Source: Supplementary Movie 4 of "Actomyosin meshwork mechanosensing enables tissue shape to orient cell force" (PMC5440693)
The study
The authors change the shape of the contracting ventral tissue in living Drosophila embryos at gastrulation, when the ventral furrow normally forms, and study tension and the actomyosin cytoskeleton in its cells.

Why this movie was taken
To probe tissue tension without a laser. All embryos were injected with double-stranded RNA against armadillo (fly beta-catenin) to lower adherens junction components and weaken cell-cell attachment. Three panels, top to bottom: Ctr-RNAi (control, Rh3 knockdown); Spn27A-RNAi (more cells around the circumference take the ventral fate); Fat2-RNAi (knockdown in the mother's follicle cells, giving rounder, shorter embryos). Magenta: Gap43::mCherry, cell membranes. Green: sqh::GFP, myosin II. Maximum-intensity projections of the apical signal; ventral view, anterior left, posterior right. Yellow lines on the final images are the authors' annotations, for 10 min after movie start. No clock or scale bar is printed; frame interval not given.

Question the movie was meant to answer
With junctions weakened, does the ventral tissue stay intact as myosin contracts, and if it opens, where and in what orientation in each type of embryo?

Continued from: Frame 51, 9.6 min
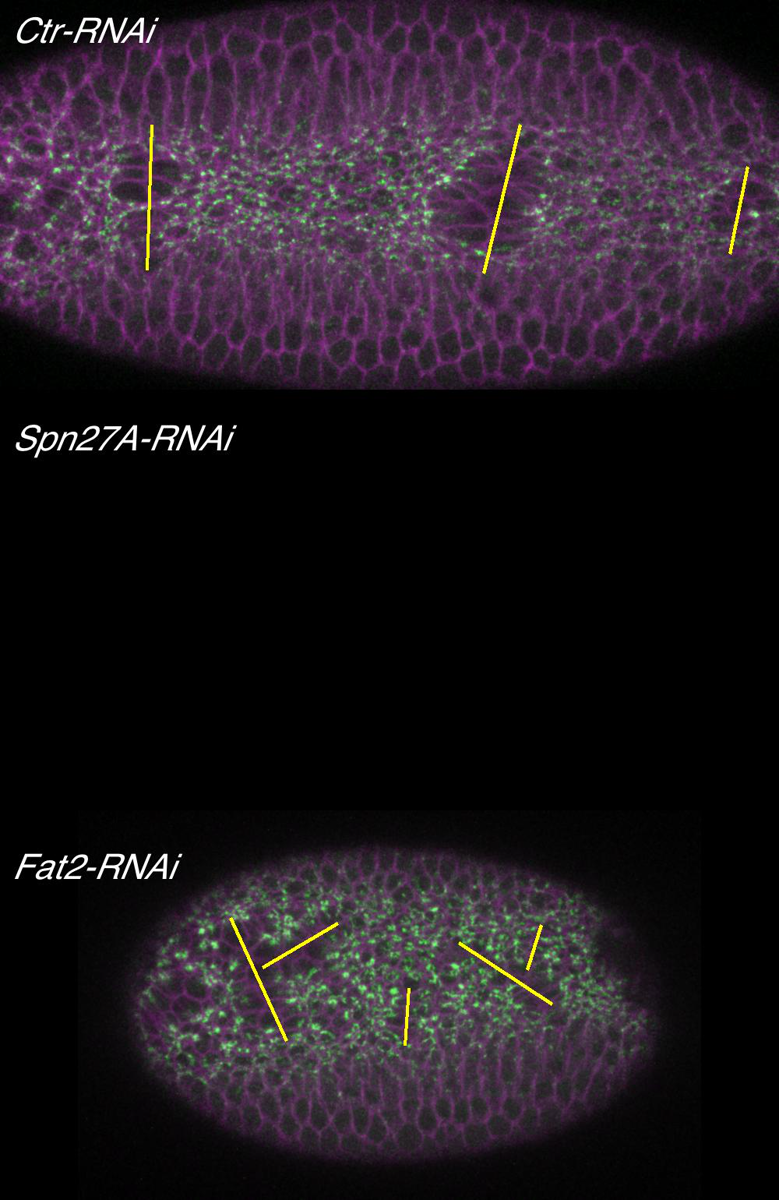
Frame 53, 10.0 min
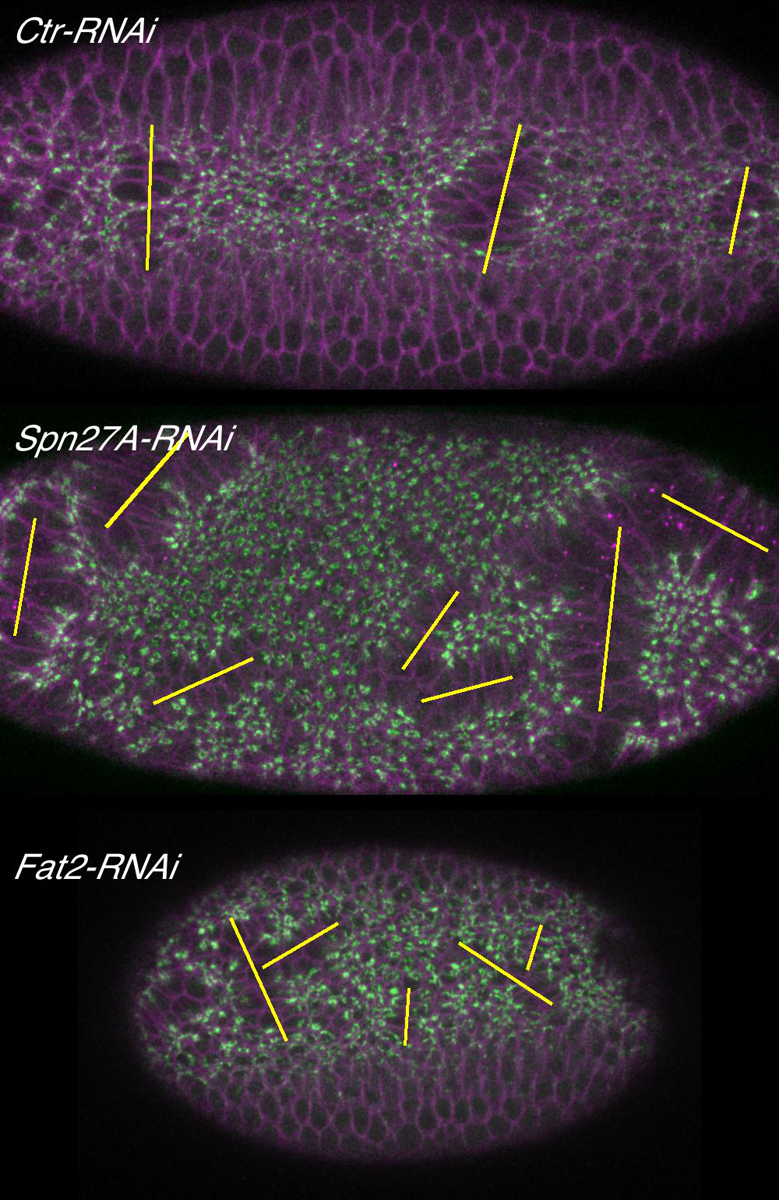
The Spn27A-RNAi mesoderm has not rejoined: this is its annotated 10 min state, from before the central sheet failed, matching about 4.4 min on these labels. All three embryos can now be compared at the same time after recording began, although Spn27A-RNAi already carried more myosin at its start. Most of its cells hold myosin in compact clusters or small rings in their apices, so contractility is widespread while coupling is already lost at many sites.

The authors mark seven separations: two nearly crosswise, two strongly oblique and three closer to lengthwise. Cells support this reading locally, stretching along the anterior–posterior axis in the large posterior opening but crosswise in the near-lengthwise one behind the central sheet. The widened tissue therefore carries substantial tension in several directions, whereas the control's three separations all run across its band. Longer recording cannot alone explain this difference. Probably a broader contractile domain resists crosswise shortening more, so tension becomes less one-sided, much as in the rounder Fat2-RNAi embryo. One embryo per condition remains limited evidence.

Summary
Ventral cells contract apical myosin networks, and adherens junctions join these into a tissue-wide sheet that pulls on its neighbours. With β-catenin reduced, all three embryos began apparently intact (0.0 min), with Spn27A-RNAi already richest in myosin. Control and Fat2-RNAi flanking cells were drawn toward the ventral band, so attachment persisted. Large openings appeared from about 1.5–1.9 min in Spn27A-RNAi; in the control a weak spot at 2.1–2.3 min became a clear opening by 2.9 min, and a broad Fat2-RNAi opening followed at 3.1–3.5 min. The control band parted into successive segments, then its load shifted into lengthwise strands (5.2 min). Fat2-RNAi started a posterior fold that partly reversed as the band broke into clumps and chains (4.2–6.2 min). Spn27A-RNAi kept a large central sheet until about 7.3 min, then resolved into separate contractile centres (9.4 min). Membranes spanned the openings, so apical networks probably uncoupled without cells fully detaching; some may be tethers, as in other junction-depleted furrows [PMC11321041]. These are label times: the 10 min states match frames labelled 3.5 (control), 3.8 (Fat2-RNAi) and 4.4 min (Spn27A-RNAi), so real times were roughly 2.3–2.9 times longer and differed between panels.

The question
The tissue did not stay intact as a contractile sheet in any embryo, although true holes were not shown. In the study's movie of the same types with intact junctions, the control furrows and no comparable scattered openings appear. At 10 min (held frames at 6.7 and 10.0 min), the control's three marked separations cross the band, near both ends and posterior of its middle, consistent with dominant anterior–posterior tension. Fat2-RNAi has five, three near crosswise and two 30–33° from the long axis. Spn27A-RNAi has seven, scattered over the widened ventral tissue, including three within 30° of the long axis. Tension therefore seems less one-sided when tissue or embryo shape changes. Cell stretch at 3.7, 5.4 and 6.7 min supports this, as do the study's laser wounds, elongated lengthwise in the control and rounder in Fat2-RNAi. Each condition here has one embryo.

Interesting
First, many Spn27A-RNAi apices carry myosin in small rings, whereas control myosin later aligns into lengthwise strands. Balanced pull may favour rings and one-sided pull strands. The study's laser movies support this with junctions not targeted: lowering crosswise resistance in Spn27A-RNAi leaves lengthwise strands between the cuts, and lowering lengthwise resistance in the control gives rings. Confidence is fairly high that tension matters, lower that it alone explains the pattern here. Comparing rings just before and after a natural opening beside them would test it.

Second, isolated Spn27A-RNAi cells, pairs and clusters stay myosin-rich (9.4 min). Contractility may not need tissue-wide coupling, only its transmission does; in α-catenin-depleted furrows, ruptured apices contract independently into single foci [PMC11321041]. Confidence is fairly high that myosin persists, moderate that it still pulls. Myosin pulse tracking and laser cuts around isolated clusters would test this.

Third, cells inside openings become myosin-poor yet keep membrane outlines. They may lose myosin after uncoupling, or start weaker and be stretched by stronger neighbours. Confidence is low, because the projection could miss deeper myosin. Tracking single cells with E-cadherin, Snail and myosin reporters in depth would distinguish these.

